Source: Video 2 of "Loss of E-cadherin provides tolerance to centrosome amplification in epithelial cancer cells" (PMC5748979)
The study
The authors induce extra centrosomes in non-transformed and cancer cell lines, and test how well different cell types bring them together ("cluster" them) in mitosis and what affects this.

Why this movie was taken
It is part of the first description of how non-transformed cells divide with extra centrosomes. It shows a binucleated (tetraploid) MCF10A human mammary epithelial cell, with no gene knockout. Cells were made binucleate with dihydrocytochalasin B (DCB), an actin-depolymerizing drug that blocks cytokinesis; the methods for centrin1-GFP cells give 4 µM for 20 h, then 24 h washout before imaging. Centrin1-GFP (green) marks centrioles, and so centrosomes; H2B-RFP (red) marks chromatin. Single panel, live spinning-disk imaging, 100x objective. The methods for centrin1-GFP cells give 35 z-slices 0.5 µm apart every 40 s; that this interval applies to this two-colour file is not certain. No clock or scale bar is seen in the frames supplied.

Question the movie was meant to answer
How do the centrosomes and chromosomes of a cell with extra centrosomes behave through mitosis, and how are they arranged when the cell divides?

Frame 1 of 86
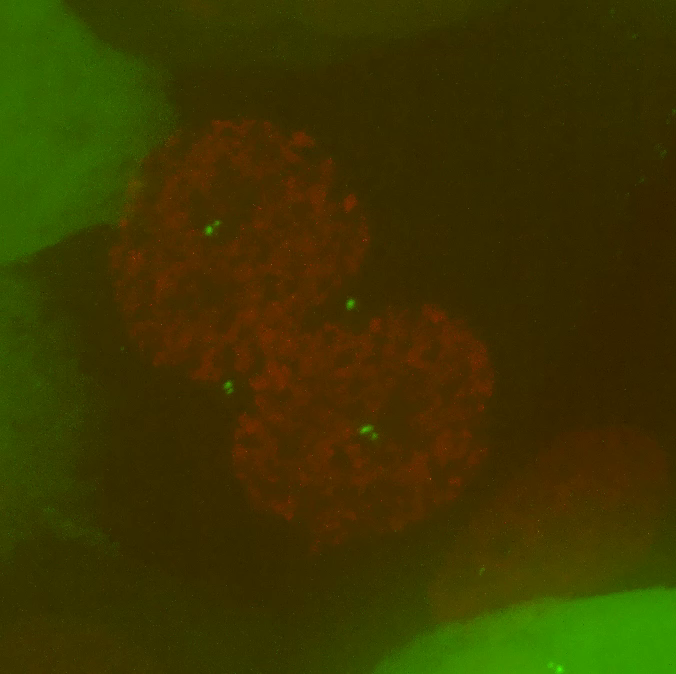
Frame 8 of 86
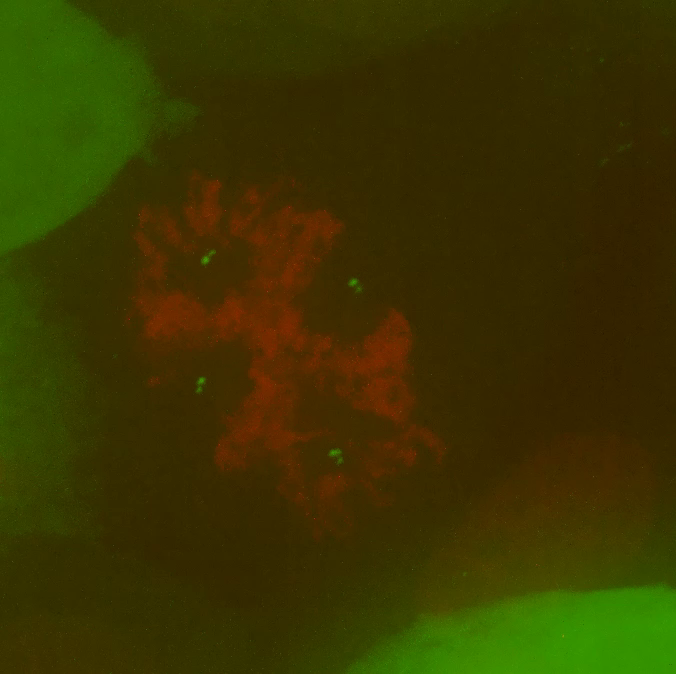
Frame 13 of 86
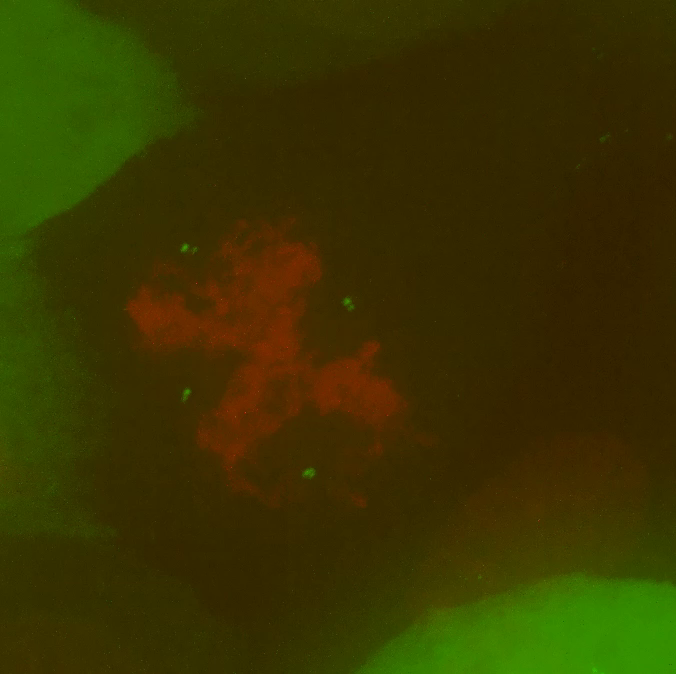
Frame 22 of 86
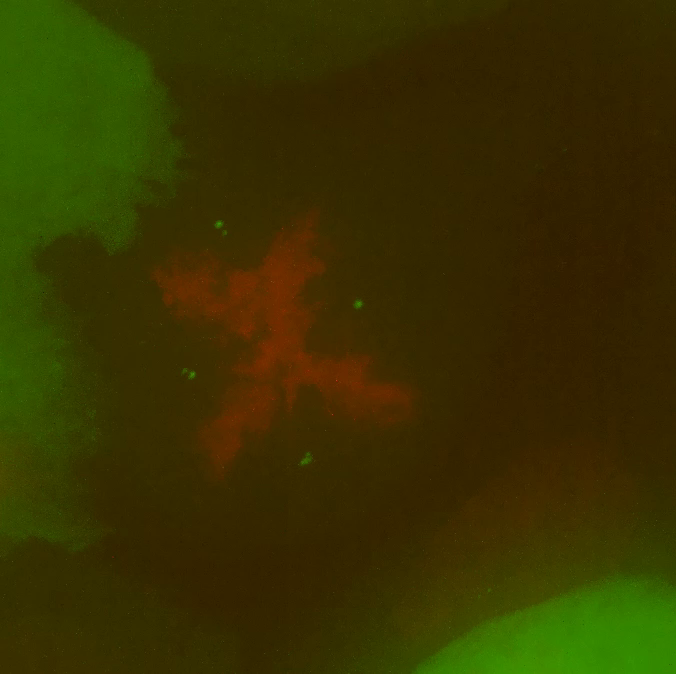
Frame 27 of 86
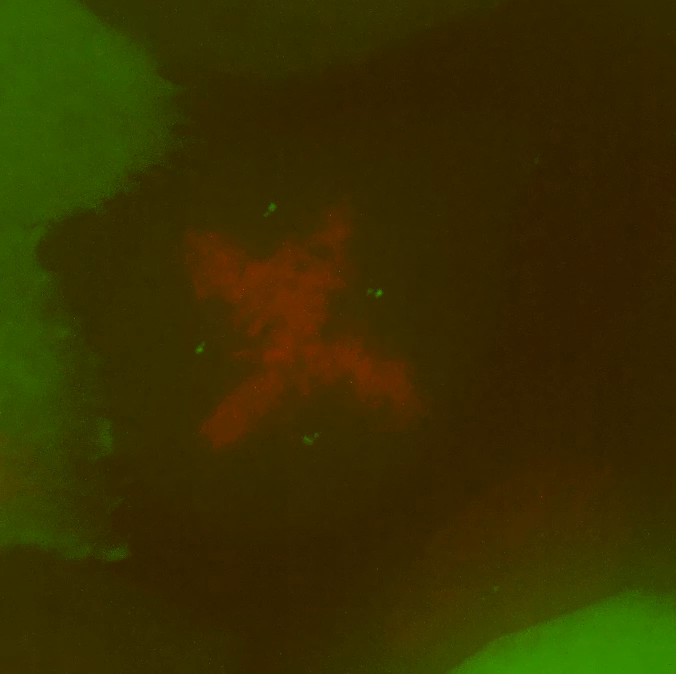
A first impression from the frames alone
The tetrapolar array keeps turning in one sense from prophase to the end. The notes record small separate turns. Added up, they go almost entirely one way. By my rough reading of the sheets, both diagonals turn clockwise in this view by about 30 degrees between frames 1 and 46, pause in late metaphase, then continue, reaching about 40–50 degrees by frame 79. The two diagonals agree within several degrees at most sampled times, as for one linked body, while neighbouring cells do not rotate. A randomly pushed spindle should rock back and forth. Established: human spindles can carry a chiral twist, and dynein at the cortex can rotate spindles toward contact cues. Inference: unequal cortical pulling (one side has neighbours, the other is free), a chiral cortex, or motor-generated torque could drive it. A single cell cannot separate chirality from a one-off response to contacts.

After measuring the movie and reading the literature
Four-pole spindle slowly turns as one unit
In one human breast cell dividing with four centrosomes, the whole cross-shaped spindle turns slowly one way by about 40 degrees before the chromosomes separate; of three such cells filmed, two turn steadily but in opposite directions and the third turns and comes partly back, so no built-in handedness is seen.

Three tests this finding needs are missing: 3D tracks, perturbation of the cortex or its motors, and many untreated tetrapolar cells. What follows is the turning of one cell in projection, with two HSET-depleted cells for comparison.

The cell enters mitosis with two nuclei and four centrosomes and never brings the centrosomes together. The chromosomes form a cross, one centrosome in each quadrant, and the cell divides in four. The first reader saw the cross keep turning one way. That is correct up to telophase. Tracking every frame gives a clockwise turn of 32° by frame 46, 38° about anaphase onset and 50° by frame 79. The diagonals stay near-perpendicular, and the H2B-labelled cross turns by nearly the same amount, measured in the red channel. So poles and chromosomes move as one body. Neighbour patches show no matching drift, and tilt would not turn two perpendicular diagonals equally. From about frame 68 the diagonals begin to differ and after 79 they part, as centrosomes move beside daughter nuclei.

Persistence is moderately supported. Smoothed, 51.5° is forward and 4.5° backward. Raw steps are only 57% clockwise up to frame 57, and the net turn is 2.2 to 3.2 SD of a matched random walk.

In all, 2 of 3 tetrapolar cells turn persistently, in opposite senses. Video 5 (HSET-depleted) turns about 43° counterclockwise over frames 18-70, but goes the other way before and about 13° back afterwards. Video 6 (HSET-depleted, no E-cadherin) turns about 18° counterclockwise and about 15° back (approximate). Unless one file was mirrored, a fixed handedness is not supported.

The best reading is ordinary spindle rotation during rounding. Uneven cortical pulling is inferred, not seen, from bipolar work: LGN-dependent rotation in HeLa (PMC7521479), the nearest known result, and slow rotation in Xenopus epithelium. Against any simple target, the array aligns with neither axis of the nearly round outline, and the final pose to the neighbour differs between Videos 2 and 5. Whole-cell rotation is not excluded: texture gave no usable answer once centrosomes were masked.

The source paper shows this cell in Fig. 1B. I found no rotation described or plotted in Figs 1, 5, 6, the searched text or the supplement text; its live measures are distances, which do not register a common turn. The supplement confirms 40 s frames, so the rate to anaphase is about 1° per minute. I found no paper on rotation of tetrapolar spindles, in open titles and abstracts only. This is a modest new case of a known behaviour.

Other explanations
(1) Undirected slow random turning that happened to go one way: about 25%. For: net turn only 2.2-3.2 SD from a random walk, few chosen cells, V6 turns and returns, V5 reverses before and after its run. Against: steeper-than-diffusive MSD in V2, and V5's seven consecutive 7-frame blocks all counterclockwise.
(2) The whole cell body turns on the substrate as it rounds: about 11%. For: concurrent translation of the array. Against: the outline's long axis does not turn with the array (weak, as the outline is nearly round); turning does not scale with translation (block correlations -0.09 and 0.33). Cytoplasmic texture cannot decide: an apparent co-rotation vanished when centrosomes were masked, leaving correlation at zero shift, consistent with static image texture.
(3) One fixed sense in all cells (chirality): about 3%. Against: 1 clockwise and 1 counterclockwise among the 2 persistent turners, with V6 mainly counterclockwise. V5 and V6 are HSET-depleted, and equal viewing orientation of the files is assumed.
(4) Artefact (stage drift, tilt, tracking): about 1%. Against: neighbours, inter-diagonal angle and H2B agreement.

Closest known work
Nearest: PMC7521479 (passages opened): bipolar HeLa spindles rotate in rounded cells towards the interphase long axis through LGN-dependent cortical forces. Same: slow rotation during rounding. Different: bipolar, 94 control and 96 LGN-RNAi cells on lines, with a measured target and a tested cause. Left as new here: only that a tetrapolar array can turn as one body, in 2 of 3 cells, in opposite senses, cause untested.
PMC5839792 (passages opened): cites Larson and Bement 2017 (not opened) for slow rotation of Xenopus epithelial metaphase spindles to the long cell axis, then oscillations. Different: bipolar, embryo tissue.
PMC12387757 (passages opened): single Caco-2 cells with clockwise nuclear rotation from chiral actomyosin. Different: interphase, hours-long, always one sense.
PMC5216124 (opened; 'rotat' gave no match; abstract): E-cadherin/LGN contact cue for division orientation.
PMC12121739 (opened; 'rotat' and 'tetrapolar' gave no match): adhesion and HSET in pole clustering. PMC12193269 (opened; terms gave no match): prometaphase long axis predicts spindle orientation (abstract).
No openly searchable paper reporting rotation of a tetrapolar spindle was found.

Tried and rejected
Fixed chirality: against by the opposite sense in V5. Alignment to the rounded outline: not seen. Rotation explained by translation: no convincing correlation. Cell-body rotation from green texture: an apparent match was produced by centrosomes inside the annulus; masked, the test gives zero shift in most steps and cannot decide; it had no positive control. The first automatic tracks for V3 and V6, and part of V1, were wrong on the overlay. V6 and the end of V5 were redone with tracking seeded by eye; on that overlay one early V6 circle (frame 15) and one or two others sit slightly off their spot. V3 was dropped; for V1 the chromosome plate angle was used.

